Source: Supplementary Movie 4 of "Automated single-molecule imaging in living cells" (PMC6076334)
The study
The authors build a robotic TIRF microscope that uses deep learning to focus, choose cells and track single molecules. They apply it mainly to the EGF receptor tagged with GFP (EGFR-GFP) in living CHO-K1 cells in multi-well plates.

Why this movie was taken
It is a demonstration of the cell-searching step. The stage steps in X and Y and takes one 33 ms TIRF snapshot per field, so successive pictures are different fields, not a time course of one cell. Grey to white signal is fluorescence near the coverslip; spots on cells should be EGFR-GFP, while bright spots outside cells can be debris. Red overlay marks regions the trained network picks as having a suitable spot density (target 1-3 molecules per square µm). The printed "Evaluation Value" and "Pos" are not defined; they are probably a score for the marked area and its position in the field. The movie's description does not name the cell line or label; CHO-K1 with EGFR-GFP is inferred from the methods. No clock or scale bar is visible in the frames supplied.

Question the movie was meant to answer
Which parts of each field, if any, does the network mark, and how do they compare with the unmarked parts?

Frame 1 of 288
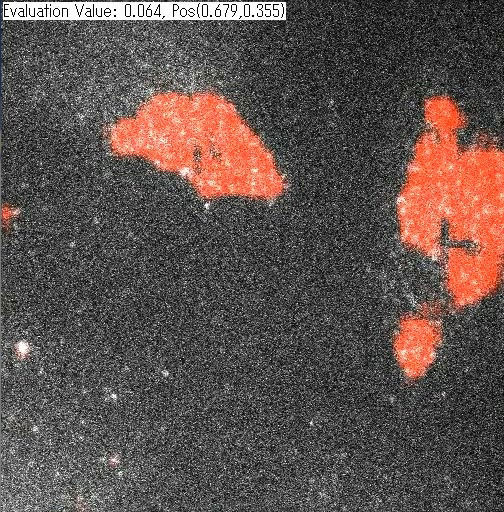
The cells being surveyed, probably CHO-K1 expressing EGFR-GFP, lie flat on the coverslip, and TIRF lights only about the lowest 100-200 nm, so the signal comes mainly from receptors in the basal plasma membrane. From other work, EGFR diffuses laterally in this membrane; EGF binding promotes its dimerisation and phosphorylation, after which receptors slow, cluster and are internalised. CHO cells have little EGFR of their own, so the tagged receptor supplies most of the pool, but its expression varies between cells. Single receptors can be tracked only where they are sparse enough to separate, and this search tests which cells meet that condition.

In this field, the network marks most of two broad basal footprints, one cut off by the field edge, and a smaller patch below the latter that may be a separate cell or a protrusion. Closely spaced puncta across these areas fit receptors spread through attached membrane. Small gaps within them stay unmarked, as does a diffuse haze beside the first cell, perhaps poorly attached membrane or out-of-focus fluorescence. Scattered bright spots on the bare glass are probably debris or adsorbed fluorophore; a few carry small marks, so selection is not perfectly cell-specific. One 33 ms snapshot cannot show receptor mobility or activation.

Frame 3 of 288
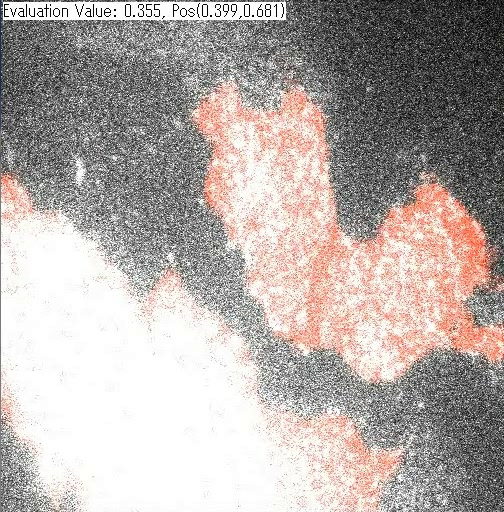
Neighbouring cells here probably carry very different amounts of EGFR-GFP. This is a new field, so the contrast with the last one is between cells and is not a response over time. One large cell saturates the image across nearly its whole basal footprint, far above its neighbours, so no single receptors can be separated there. High receptor expression is the likeliest cause, though closer membrane contact or intracellular fluorescence could add to it.

The mottled footprint beside it, perhaps two touching cells given the dimmer seam between its lobes, is marked throughout. Its patches are packed closely enough that many spots probably contain several receptors; its outer edge is dimmer. Bare glass is mostly unmarked.

Saturation hides whether the brightest cell is marked, but its rim is tinted, and the printed position, if a centroid of the mark, falls inside it. The network may therefore be accepting cell area here, not strictly the target density.

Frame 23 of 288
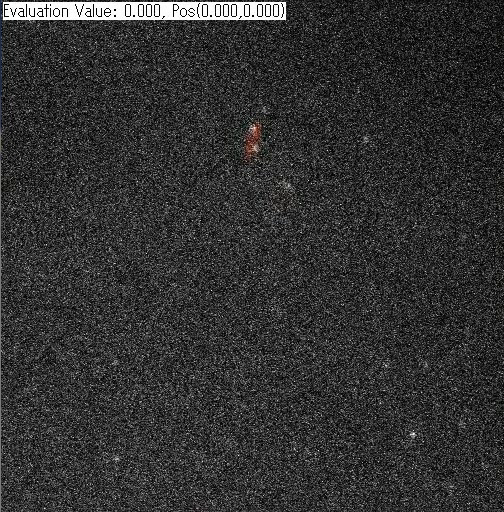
No cell presents a detectable EGFR-GFP footprint in this new field, so the drop in signal reflects where cells settled and not receptor loss, bleaching or internalisation. The glass is probably bare here: there is no broad patch of closely spaced puncta, only noise and a few isolated spots. A non-expressing cell, or one whose basal membrane lies beyond the evanescent field, would look equally dark. Poor focus is a less likely cause, since several spots remain compact.

The network marks only one short sliver containing two brighter spots. It could be a membrane remnant left by a migrating cell, or debris; a single snapshot cannot tell. A fainter smudge nearby is essentially unmarked.

The printed score and position are both zero despite that mark, so a later step probably rejects regions too small to be a useful cell. If so, the stray marks on debris noted in the first field may matter little to the final choice.

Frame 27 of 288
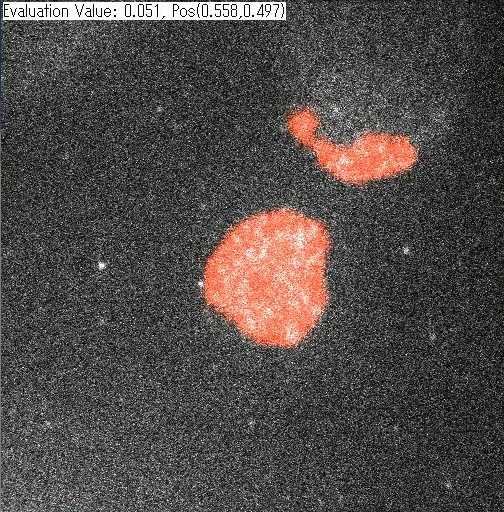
Two cells with attached, EGFR-GFP-bearing basal membrane lie in this new field, so the signal returns because of where cells settled and not because receptors recovered. One makes a compact, smooth-edged footprint with no obvious protrusions in TIRF. The other touches down only along a curved strip that narrows to a neck and ends in a small lobe. The haze in the strip's concave side probably comes from the rest of that cell, lifted beyond most of the evanescent field, though a poorly attached neighbour could look the same.

The network marks both footprints almost completely and leaves out the haze, isolated spots and bare glass. Mottling within the marks fits unevenly distributed receptors or variation in membrane-glass distance; its broader patches may hold several receptors.

The printed position falls inside the rounder cell but is shifted toward the strip, as a pooled centroid would be. Read that way, the position in the field with the saturated cell, far from the visibly marked footprint beside it, does imply that the saturated cell was counted.

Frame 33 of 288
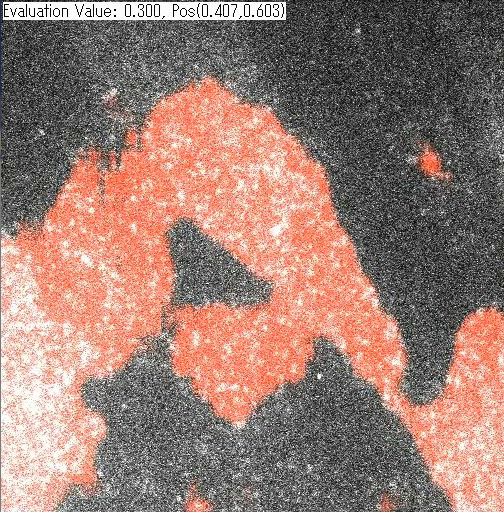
Several cells, probably growing as neighbours in a local patch, fill this new field with EGFR-GFP-bearing basal membrane, so the larger signal reflects local crowding and not receptor recruitment. Their footprints meet around a roughly triangular gap of unmarked, near-bare glass. TIRF cannot show whether they form junctions, overlap or merely touch, or exactly where one cell ends. Ragged, finger-like marks along one margin may follow fine protrusions or retraction fibres, though patchy segmentation is also possible.

The cell at the field edge is much brighter than the adjoining membrane, probably through higher expression, and many of its puncta merge. The network still tints it between the saturated pixels, strengthening the earlier suspicion that it accepts cell area where single receptors would be hard to separate. It leaves out the diffuse haze beside the cells.

The score rises about six-fold, roughly with the marked fraction of the field, and the printed position lies at the gap's edge, as expected of a pooled centroid.

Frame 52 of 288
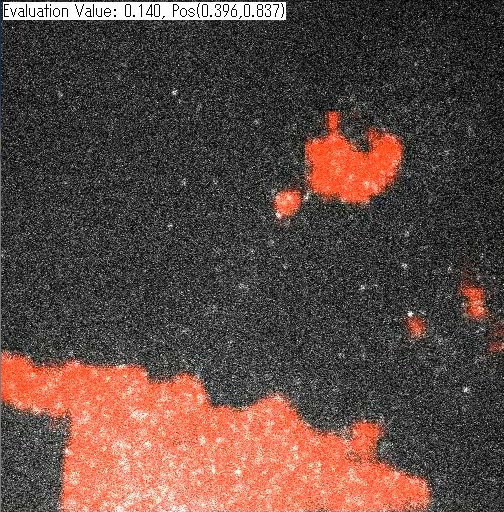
One broad cell, or two touching cells, occupies the edge of this new field, with mostly bare glass beyond. The smaller signal reflects sparser cell settlement and not receptor loss. Its basal membrane has a lobed margin and continues sideways as a narrower strip, which could be a protrusion, a trailing tail or part of a neighbour; one snapshot cannot show whether any edge is advancing. EGFR-GFP signal strengthens from the margin into the footprint, perhaps through closer membrane contact, higher receptor density or intracellular fluorescence deeper in the cell.

Apart from it lies a small notched patch with a rounded satellite. Both are dimmer under the mark with few distinct puncta, so they may be a barely attached, low-expressing cell or a shed fragment. The network marks them as well as the large footprint, again showing that it does not select only well-spread cells.

The score is about half the last field's, broadly following marked area. The printed position falls inside the large cell, but cannot settle whether the small patches count.

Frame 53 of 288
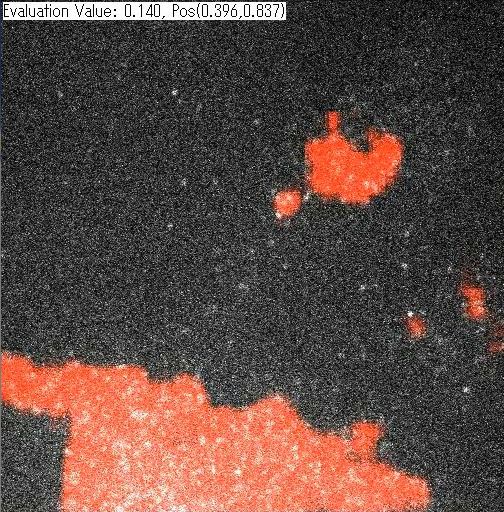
The cells show no new behaviour here: their footprints, the EGFR-GFP puncta and even the background grain match the previous frame, so this is almost certainly the same 33 ms snapshot held in the movie and not a second exposure. Receptors diffusing in a living basal membrane, and camera noise, would normally differ between two exposures. The unchanged puncta therefore do not show that EGFR is immobile, clustered or anchored, nor do the fixed margins show that the cells have stopped spreading or migrating.

The network's marks, score and printed position are also unchanged, as expected if one result is simply displayed again. This repeat cannot test how reproducible the selection is, or resolve whether the small detached patches are a weakly attached cell or shed fragments. It also means that consecutive movie frames are not always different fields, so frame count overstates how many cell areas were surveyed.

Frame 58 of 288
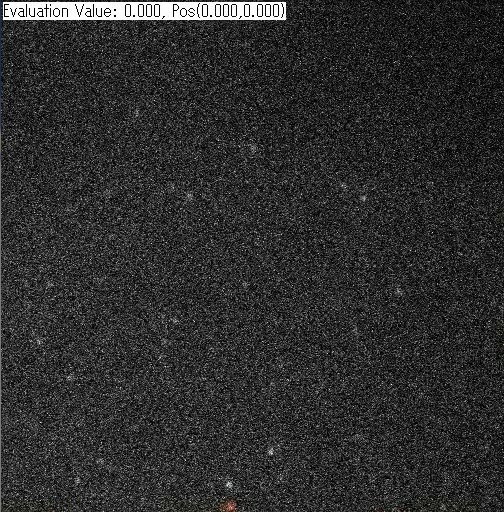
The stage has reached another field with no recognisable EGFR-GFP-bearing footprint, so the cells of the last field have not detached or lost receptor; probably none settled here. About a dozen faint, isolated spots lie on a nearly uniform background, without the dense puncta or bounded margin of attached basal membrane. They are probably adsorbed fluorophore or debris, although a very low-expressing cell with a few scattered receptors could look similar in one snapshot.

The network leaves almost all of these spots unmarked, so well-separated spots alone do not qualify. Its one clear mark is a tiny patch cut off by the field edge, near a brighter spot. It could be the tip of a cell lying mostly outside the field, or debris.

The score and position are again zero. Such a small area might round to a zero score, but the zero position does not match the patch, which supports the earlier idea that very small regions are rejected.

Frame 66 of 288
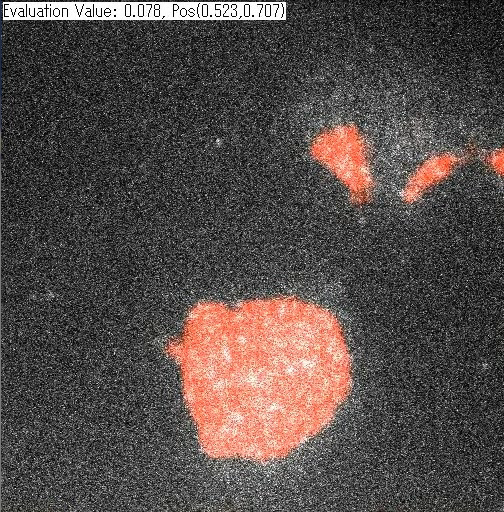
The cells in this new field differ in how they hold the glass, so the returning EGFR-GFP signal reflects a different location and not receptor recovery. One cell presses a compact, nearly continuous basal membrane against the coverslip, with a short spike at one side that could be a small protrusion or a retraction remnant. Brighter patches across the footprint may be several receptors together, closer membrane contact or vesicles just above it.

Its neighbour shows only separate contact patches bordering a diffuse haze. Probably one poorly spread or partly lifted cell bridges at least two of them, but several cells could look the same, and one snapshot cannot show whether it is spreading or detaching.

The network marks the contact areas and omits the haze, consistent with selecting close-contact membrane over out-of-focus fluorescence. The printed position lies near the large cell's centre, shifted only slightly toward the patches and well short of a centroid of everything marked, so small, narrow marks seem to count for little.

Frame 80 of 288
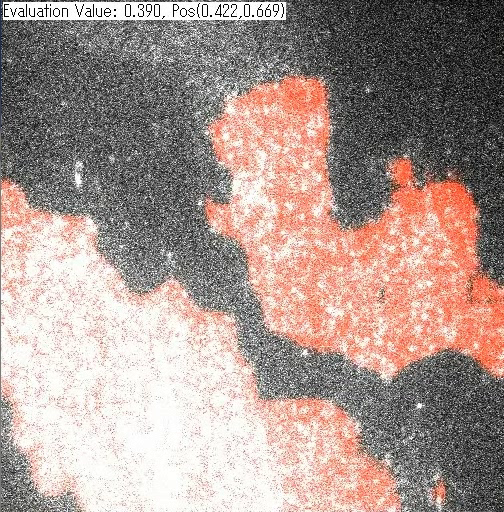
The survey has returned to the cells of its second field, so this is not a new place: an elongated particle and several spots on the glass lie where they lay at frame 3, giving two views of the same cells. The elapsed time is unknown.

The lobed footprint has remodelled. Its upper lobe has pulled in along part of one flank, a small side lobe has appeared there, and the dark seam between the lobes has largely filled in, so the seam was not a lasting gap. Its puncta no longer match although the glass spots do, as expected if receptors move in the membrane; in other CHO cells EGFR-eGFP diffuses at roughly 0.04-0.07 square µm per second (PMC6650801). The bright cell still ends abruptly against a dimmer, mottled area, so a cell-cell boundary there is likelier. Signal is lower over cells and glass alike, so bleaching, exposure or focus explains it better than receptor loss.

On the way the survey crossed a field of ragged footprints, where the printed position fell on glass between marks, as a pooled centroid can. Here tint shows across the bright cell, confirming that the network marks it, and the score (0.390, earlier 0.355) and position barely differ between visits.

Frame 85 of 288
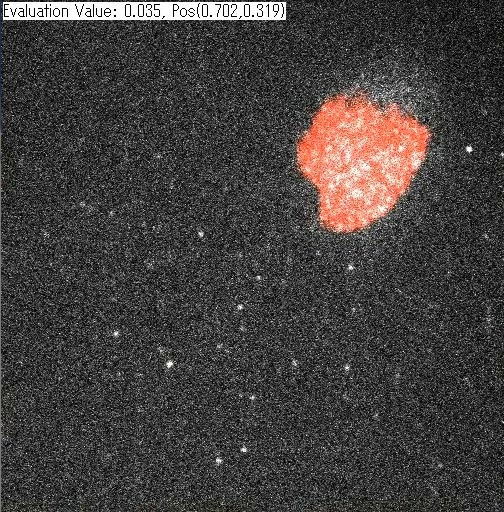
A single isolated cell holds this new field, pressing only a small patch of basal membrane against the glass, so the drop in EGFR-GFP signal reflects where cells settled. One side of the footprint ends in a smooth curve; the opposite margin is scalloped and borders a diffuse haze. Part of the cell body may overhang the glass there, with its membrane beyond most of the evanescent field. But the haze lies on the same side of the footprint as in several earlier fields, so the direction of the TIRF light may help to produce it. The cell may be incompletely spread, rounding up or simply small, and one snapshot cannot separate these.

Its patches are brighter toward the middle and smooth-edged side, fitting uneven receptor density or closer contact; the broader ones probably hold several receptors. The network marks nearly the whole contact area but omits the haze and scattered spots on the glass, probably adsorbed fluorophore or debris.

The position falls inside this lone cell. The score is about eleven-fold lower, close to the fall in total marked area only if the last field's saturated cell is included, which agrees with the tint seen across that cell.

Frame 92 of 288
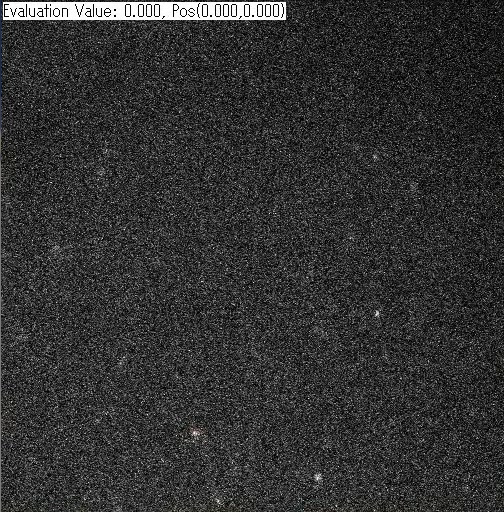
No EGFR-GFP-bearing cell appears to touch the glass in this new field, so the previous lone cell has been left behind and has not detached or lost its receptors. There is no bounded patch of dense puncta, and even brightening reveals no clear haze like the one beside that cell's scalloped edge. That corrects my first empty-field note: an expressing cell held just above the glass would probably leave some haze, so bare glass or a cell with very little EGFR-GFP is likelier than a lifted one.

The few faint spots are probably adsorbed fluorophore or debris. Several are fuzzy, so slightly imperfect focus could hide the dimmest receptors, but hardly a footprint as bright as the last one.

The network marks only a speck on one spot, yet score and position are zero. Because this speck lies well inside the field, being cut off by the edge cannot explain the zeros, which favours rejection by small size.

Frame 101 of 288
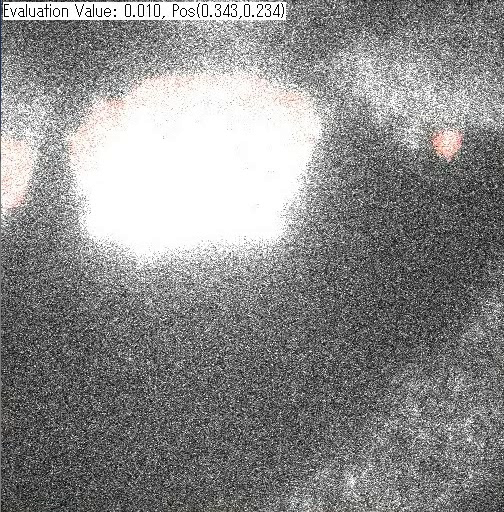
The brightest cell in this new field probably combines very high EGFR-GFP expression with fluorescence from a thick body above the basal membrane. Its signal saturates almost throughout, but the margin fades softly and a glow spreads around it, unlike the abrupt edge of the saturated cell three fields ago. It could be rounded for division, poorly attached, or dying and autofluorescent; one snapshot cannot decide. Imperfect focus may contribute, since almost no sharp puncta appear anywhere and the fine grain is mostly noise.

Neighbouring cells show mainly unmarked, diffuse haze, probably membrane held off the glass. One hazy cell ends beside a compact marked patch, perhaps its only close contact; another marked patch is cut off by the field edge.

On the bright cell, tint is visible only along one margin and its shoulders, and the printed position shifts from the cell's middle toward that margin. The score is only 0.010 although the cell covers about 12% of the field, so the network probably rejects most of it. My view that it counts overcrowded cells was too general.

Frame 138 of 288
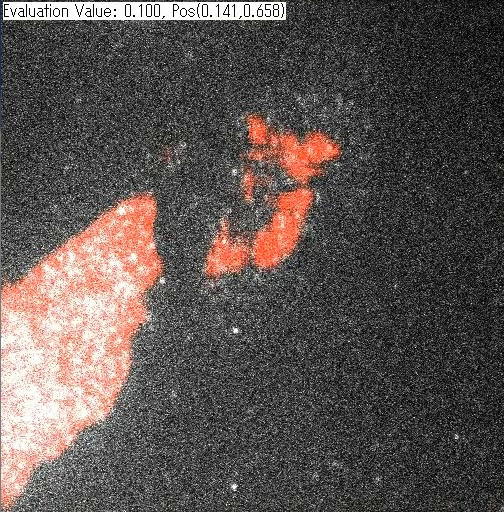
Two cells in this new field probably differ in adhesion as well as receptor load. One, cut off by the field edge, presses a continuous EGFR-GFP-bearing membrane to the glass. Its signal rises from a thin margin toward the interior, where puncta merge, through closer contact, more receptor or vesicles above. Its neighbour shows only dim, broken patches around darker gaps, perhaps one low-expressing, partly lifted cell touching at its periphery, or remnants left by retraction.

The survey first passed a bright cell edge, then several broad footprints beside a compact, bright rounded body that could be a loosely attached cell or debris. It then met one very broad, angular footprint that ends in a short lobe with a thin fibre beyond it, possibly a protrusion or a retraction fibre. These are different locations, so none of this shows spreading.

The network marks both the footprint and the patches. Yet position and score fit the large footprint alone, while the multi-footprint field gave a position on glass between cells. The pooled centroid therefore gives little weight to small, broken pieces.

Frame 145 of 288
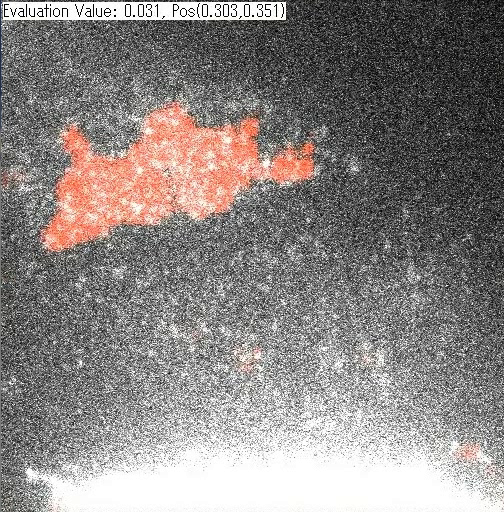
Neighbouring cells in this new field again probably differ greatly in EGFR-GFP, adhesion or both. One footprint, or two touching cells given a faint dark seam, presses patchy membrane to the glass and sends out short horns and a narrow-necked lobe, perhaps protrusions or retracting ends. Dim, broken puncta beyond its upper margin suggest looser membrane. The cell cut off by the field edge saturates completely, and its glow fades far across the field. High expression plus fluorescence from a thick body is likely, though dead-cell autofluorescence is possible; a thin spike at one end suggests it keeps some attachment.

The network marks nearly all of the footprint, and the printed position lies near its centre. The bright cell shows tint only at one margin and evidently adds little to that position, supporting rejection of extreme overcrowding.

The score falls about three-fold although marked area falls by only about two-fifths. This footprint is narrow and ragged, and the area well inside its outline falls by half, so the score probably weighs the interior of a mark more than its margin.

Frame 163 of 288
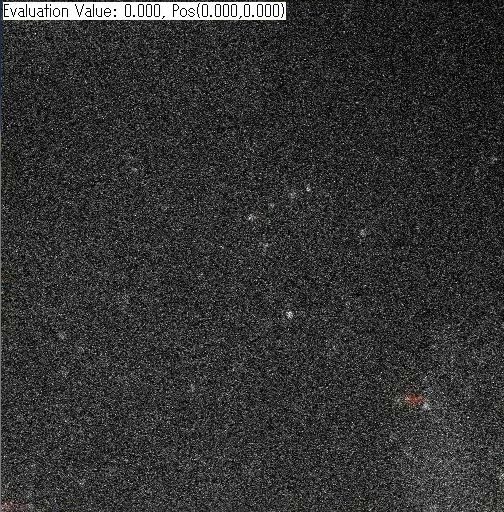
No EGFR-GFP-bearing cell presents a broad basal footprint in this new field, so the previous cells have been left behind and have not detached. This field is not wholly empty, though: brightening reveals a diffuse haze near one corner, without a sharp margin or dense puncta. A cell held mostly above the evanescent field could produce it, as my note on the earlier empty field predicted, but so could glow from a bright cell just outside the field.

The network omits the haze but marks a small patch with bright spots at its margin. If the haze is a lifted cell, this may be one of its few contacts with the glass; otherwise it is probably debris. About half a dozen spots elsewhere form a loose group that stays unmarked, perhaps adsorbed fluorophore or membrane left by a migrating cell.

A second faint mark lies at the field edge, yet score and position are zero, again consistent with rejection of small regions even when there is more than one.

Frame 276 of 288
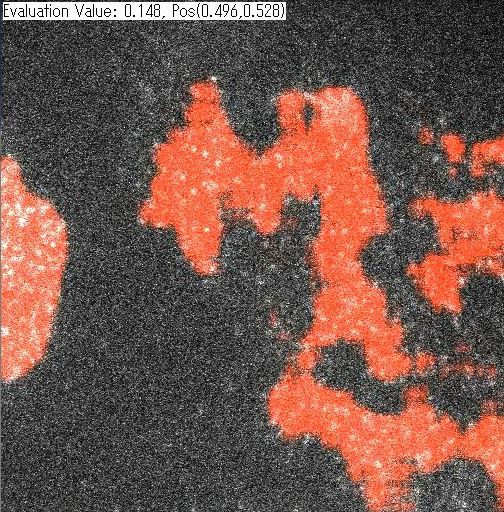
Cells here cling to the glass in contrasting ways. One, cut off by the field edge, presses down a smooth-margined footprint crowded with bright puncta. Its neighbours form a branching, ragged network of narrow bridges and lobes, probably several poorly flattened or loosely touching cells. Faint spots in many gaps exceed those over open glass, so some gaps are probably covered by lifted or receptor-poor membrane; retraction could leave such a pattern. Puncta in the network stand farther apart and may suit single-receptor tracking better, yet both areas are marked.

The survey earlier passed the most extreme cells so far. One field held a saturated, angular body and, apart from it, bright curved filaments, perhaps detached retraction fibres or debris. In another, a saturated mass filled over four-fifths of the field and bore radiating fibres, as a very high-expressing or dying cell might. The network left nearly all of these unmarked, with scores of 0.003 and 0.013, so extreme brightness is rejected. Between and after them came ordinary footprints, including a lone notched cell with haze.

Here the position falls in an unmarked gap, pulled toward the compact cell, and the score is lower than the marked area would suggest, as expected if narrow bridges count little.

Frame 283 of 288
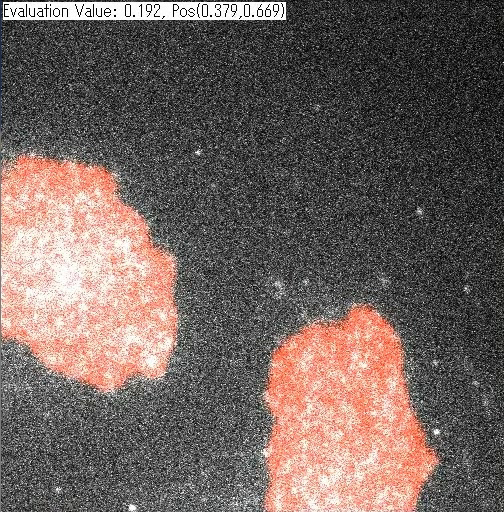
Two well-attached cells separated by open glass occupy this new field, so the change from ragged network to broad footprints reflects where cells settled and not spreading. The cell at one field edge carries the stronger EGFR-GFP signal, rising from a scalloped, dimmer margin to a nearly saturated interior. A thicker cell centre, with receptor in vesicles or the secretory pathway just above the basal membrane, could add to this, as could closer contact. Its neighbour is more evenly mottled, with one pointed corner that may be a small protrusion or a retraction point. Faint spots beyond its notched end could be membrane left behind, or debris.

The network marks both footprints almost wholly, although their merged puncta look harder to track singly than the sparse ones in the ragged network. The position falls on glass between the cells, so the brighter one counts. The score is about 30% higher although the marked area is at least a fifth smaller, because these broad footprints keep more of their area away from an edge. The score therefore seems to favour broad, unbroken membrane, whatever its spot density.

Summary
The cells, probably CHO-K1, spread their basal membranes on the coverslip, where TIRF makes EGFR-GFP visible as closely spaced puncta. From other work, receptors diffuse in this membrane and slow after EGF (PMC6650801). Activation cannot be read from single 33 ms snapshots. Without a clock, only frame numbers are available, and each result is held for 2 to 23 frames. The 288 frames therefore show 31 results, from 30 places, because frames 3 and 80 show the same cells.

The survey met separate footprints (frame 1), a cell far brighter than its neighbour (3), and no clear cell (23). It passed compact and curved contacts (27), crowded neighbours (33), and one image held over several frames (52-53). After another cell-free field (58) came patchy contacts beside haze (66), the return to the bright cell and its neighbours (80), a small lone cell (85), and mostly empty glass (92). Very bright, glowing cells appeared at 101 and 145, broken contacts at 138, and haze with few contacts at 163. A saturated body with bright filaments (193) and a saturated mass with radiating fibres (215) preceded a ragged network (276) and two well-attached cells (283).

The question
The movie answers this partly. The network marks most attached, punctate basal membrane (1, 27, 33, 283) and leaves out bare glass, diffuse haze and most isolated spots (23, 58, 92). It also marks broken patches and specks (138), and crowded membrane where puncta merge (33, 80), but rejects most of the very brightest objects (101, 145, 193, 215). It therefore looks more like a detector of attached cell area with an upper brightness limit than a strict density filter. The score closely follows the fraction of the field lying well inside the marked outlines (r² about 0.99 in the 24 results where the mark could be traced), so small or ragged marks count little and specks score zero. Position behaves mostly like the centroid of that inner area. With no scale bar or resolved counts, the 1-3 molecules per µm² target cannot be checked.

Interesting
1. Between frames 3 and 80 the same cells changed: one lobe pulled in along a flank, a dark seam largely filled in, and the puncta were rearranged while spots on the glass stayed put. I am sure of the return and of the changes in margin and puncta. Signal also fell over cells and glass alike, so bleaching, exposure or focus is likelier than receptor loss. Timed return visits with fixed exposure and receptor tracking would show how far this is diffusion, turnover or cell movement.

2. EGFR-GFP load appears to differ sharply between cells (3, 80, 145, 215). Even a stable CHO line expressed EGFR-eGFP over a broad range, and other work it cites found preformed dimers at high expression (PMC6650801), so basal dimerisation could vary here. Thick or dying cells are alternatives. I am fairly sure of the brightness difference, less of its cause. Calibrated imaging with membrane and viability dyes, then phospho-EGFR staining in the same cells, would test it.

3. Some footprints are patchy or bordered by haze (27, 66, 138, 276), and others brighten toward the interior (52, 283). Uneven contact, partial spreading, retraction or vesicles just above the membrane could explain these. Where haze stands out (1, 27, 85, and frame 250) it tends to lie on the same side of the footprint, so the direction of the TIRF light may contribute. I am moderately sure that contact is uneven. Time-lapse TIRF from opposite angles, with interference reflection and a paxillin or endosome marker, would separate these.

